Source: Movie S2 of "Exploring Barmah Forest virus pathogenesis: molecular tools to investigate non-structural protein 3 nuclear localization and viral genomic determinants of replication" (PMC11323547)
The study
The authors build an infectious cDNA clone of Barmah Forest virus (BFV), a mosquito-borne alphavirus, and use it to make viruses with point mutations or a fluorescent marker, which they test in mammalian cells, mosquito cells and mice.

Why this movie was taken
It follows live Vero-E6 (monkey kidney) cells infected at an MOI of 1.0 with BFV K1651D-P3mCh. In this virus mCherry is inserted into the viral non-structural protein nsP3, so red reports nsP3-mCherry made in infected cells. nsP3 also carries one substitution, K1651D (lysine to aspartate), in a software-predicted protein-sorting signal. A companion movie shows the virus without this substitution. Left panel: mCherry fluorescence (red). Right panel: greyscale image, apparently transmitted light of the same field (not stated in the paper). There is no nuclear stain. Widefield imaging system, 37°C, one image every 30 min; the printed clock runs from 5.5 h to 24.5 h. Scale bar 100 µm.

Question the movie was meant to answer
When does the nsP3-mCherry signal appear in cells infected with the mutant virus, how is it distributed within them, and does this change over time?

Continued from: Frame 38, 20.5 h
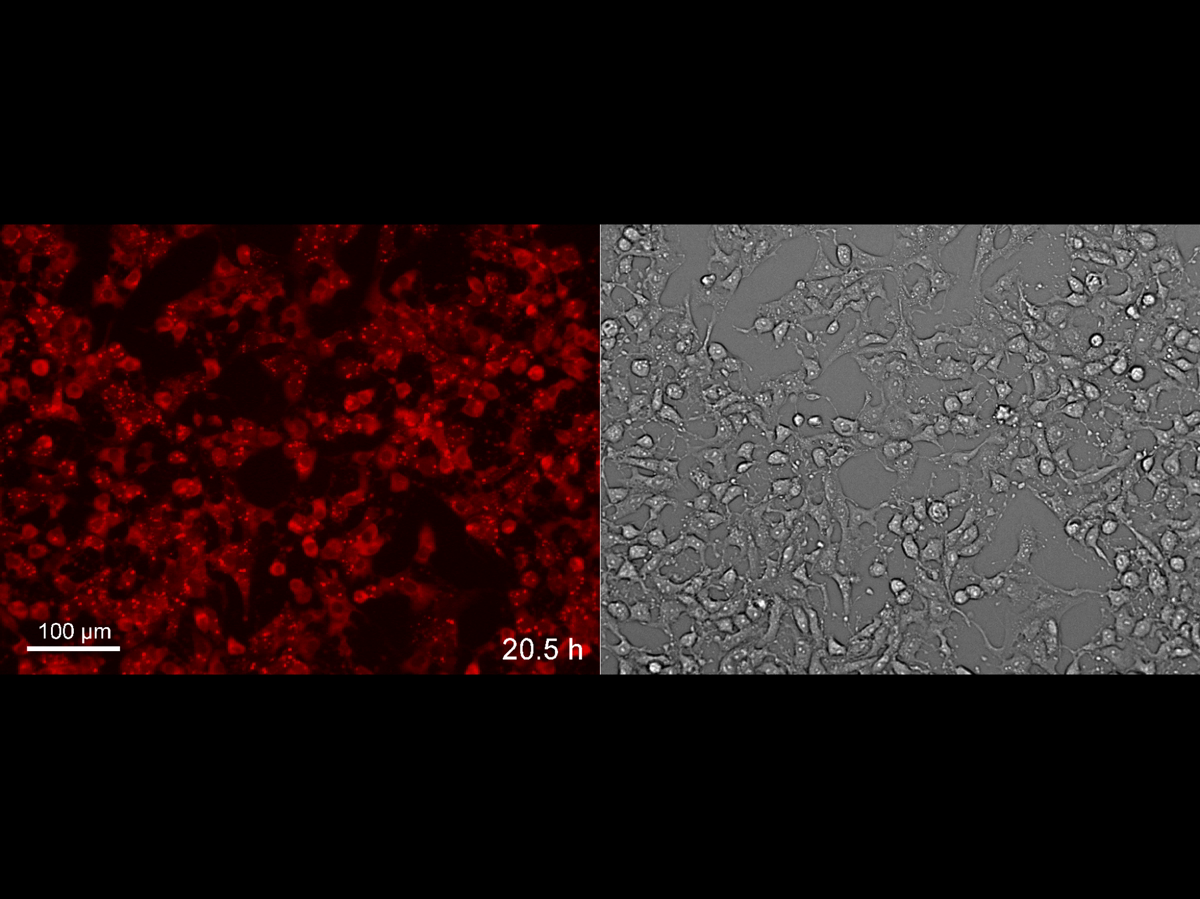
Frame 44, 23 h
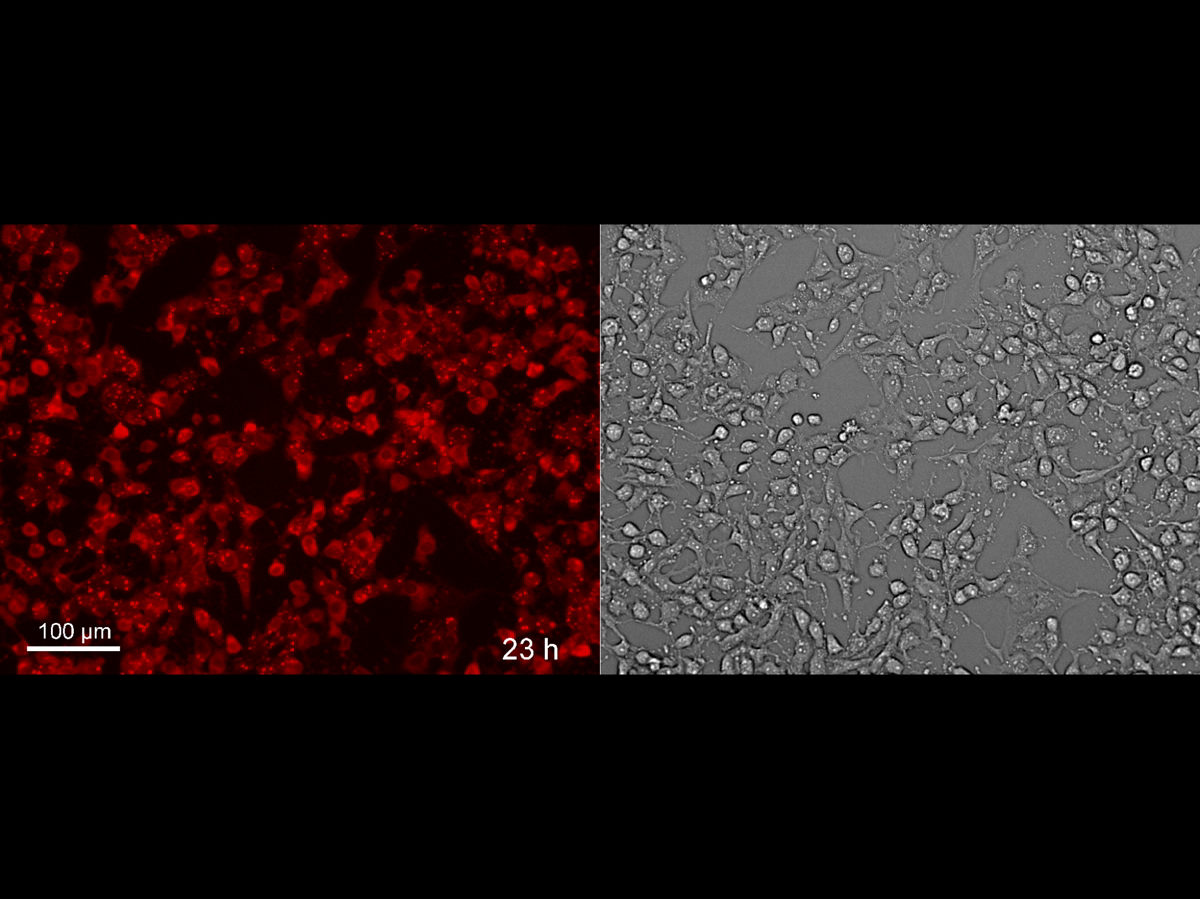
Two more nsP3-positive cells die visibly, adding to the infected cells already lost. One, beside a large granular cell, draws in with its K1651D nsP3 foci still visible at 21-21.5 h. It becomes irregular and blebs at 22 h, then is compact and refractile by 23 h. A second, also still attached with foci at 21.5 h, turns lobed at 22 h and is a blebbed cluster by 22.5 h, with intense signal at the same site. This speed and blebbing suggest apoptosis, though the stain-free images cannot identify the pathway or prove virus caused it.

In both cells, separate foci give way to one bright, nearly uniform mass, as in the cell that collapsed at 19-19.5 h. The granules may disperse as the cytoplasm collapses, but crowding and blur in a thick cell could simply hide them.

Elsewhere nsP3 stays near its plateau and contraction advances slowly. Living granular cells keep many scattered foci, while smooth cells persist, so late infection has not merged these two patterns.

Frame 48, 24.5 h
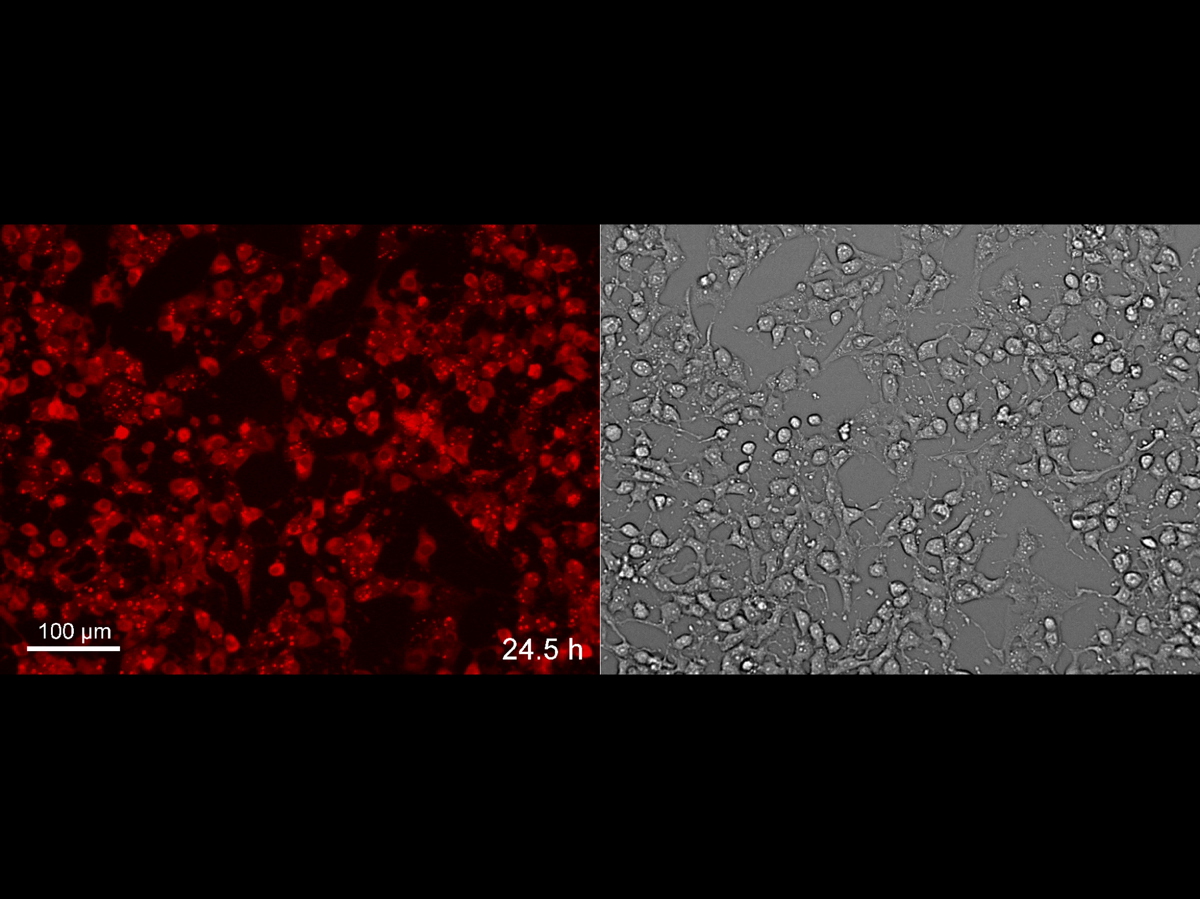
The infected monolayer ends the movie losing cells one by one, while its survivors keep the same nsP3 pattern. Three more nsP3-positive cells collapse within 1.5 h. One is still granular at 23-23.5 h, blebs at 24 h and is compact by 24.5 h. A slender cell breaks into an irregular refractile cluster by 23.5 h and is a small refractile body by 24.5 h. A third, spread at 23.5 h, blebs at 24 h and contracts into a compact, bright body. This sequence again resembles apoptosis, probably driven by infection, although no uninfected control is shown. As in the cells that died earlier, nsP3 becomes a nearly uniform mass, through dispersal or crowding and blur.

Overall nsP3 remains near its plateau. Most surviving cells retain many scattered foci, with smooth cells among them, and where single cells can be resolved the nucleus is still no brighter than the cytoplasm. K1651D nsP3 therefore forms foci within hours of becoming detectable, and they persist at the population level to 24.5 h. In the companion movie, nsP3 without the substitution also forms cytoplasmic puncta but fills the nuclei brightly from the first hours to the end. The substitution thus appears to prevent nuclear accumulation rather than focus formation, as expected if it disables a nuclear import signal.

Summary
Barmah Forest virus turns Vero cells into producers of its replication proteins. In alphaviruses generally, genomic RNA is translated into a polyprotein and cleaved; nsP3 then joins replication complexes and host-protein granules. Here, some twenty cells already contain nsP3-mCherry at 5.5 h, some with puncta. Positive cells about double by 8 h and fill much of the monolayer by 10.5-13 h, through late first-round expression and possibly virus spread, which this marker cannot separate. K1651D nsP3 stays cytoplasmic, around dimmer nuclei. It gathers into many foci in most cells, while a minority stays smooth. Infected cells still divide at 6-8 h: nsP3 fills the rounded cell evenly, then leaves the daughters' nuclei. Total signal is half-maximal near 10.5-11 h, nearly complete by 15.5 h, then flat. Foci persist at the population level to 24.5 h. Most cells tolerate this load for hours, but single nsP3-positive cells bleb and collapse from 15.5 h, and contraction becomes widespread from 18-20.5 h. This is probably virus-induced injury, although no uninfected control is shown.

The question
The movie answers most of this. Onset is unclear for the earliest cells, which are positive before filming starts (5.5 h); most others become detectable between 6 and 13 h. Distribution is clear at cell scale: nsP3 is cytoplasmic and not concentrated in the nucleus, initially diffuse or sparsely punctate, then mostly in scattered foci with diffuse protein between them (10.5 and 15.5 h). Some cells switch from diffuse to granular within 1-2 h (6-8 h and 9.5-10.5 h). Afterwards the pattern is largely stable (15.5-24.5 h), apart from crowding in shrinking cells and even signal in rounded or dying ones. The companion movie shows what the substitution changes. Unsubstituted nsP3 also makes cytoplasmic puncta but concentrates in nuclei, at roughly two to three times the surrounding signal in hand-picked cells, against about equal or lower here, where overlapping cytoplasm hides part of the contrast. The companion's positive cells also increase more slowly, but differences in input virus could explain that. Widefield images every 30 min cannot identify the foci or follow individual ones.

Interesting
1. K1651D keeps nsP3 out of nuclei without stopping focus formation. BFV nsP3 has a predicted nuclear localization signal, and its cytoplasmic granules depend on G3BP [PMC7905232], so the substitution probably disables import and leaves G3BP binding intact. The difference in location is fairly certain; the mechanism and its value to the virus are not. Test: importin binding, nuclear-export block, and confocal imaging with a nuclear stain and G3BP.

2. Foci seem to vanish when infected cells round for mitosis and return in daughters; one cell rounded at 9.5 h, lost its foci, never divided and blebbed at 16.5 h. Mitotic state may dissolve the granules, and infection may stall division. Confidence is moderate for dispersal, since thick cells blur, and low for a viral arrest. Smooth and granular interphase cells of similar brightness also coexist for hours, so host state rather than nsP3 amount may set clustering. Test: confocal imaging with chromatin and cell-cycle markers.

3. nsP3 plateaus hours before widespread contraction, and dying cells are not consistently the brightest. Death may depend on host shutoff, infection age or innate responses. As some cells collapse, foci give way to uniform signal, through dissolution or crowding. Confidence is moderate for the plateau, which is not display clipping but could involve bleaching, and low for dissolution. Test: single-cell tracking with a caspase reporter, uninfected controls, a caspase inhibitor and fast z-stacks.

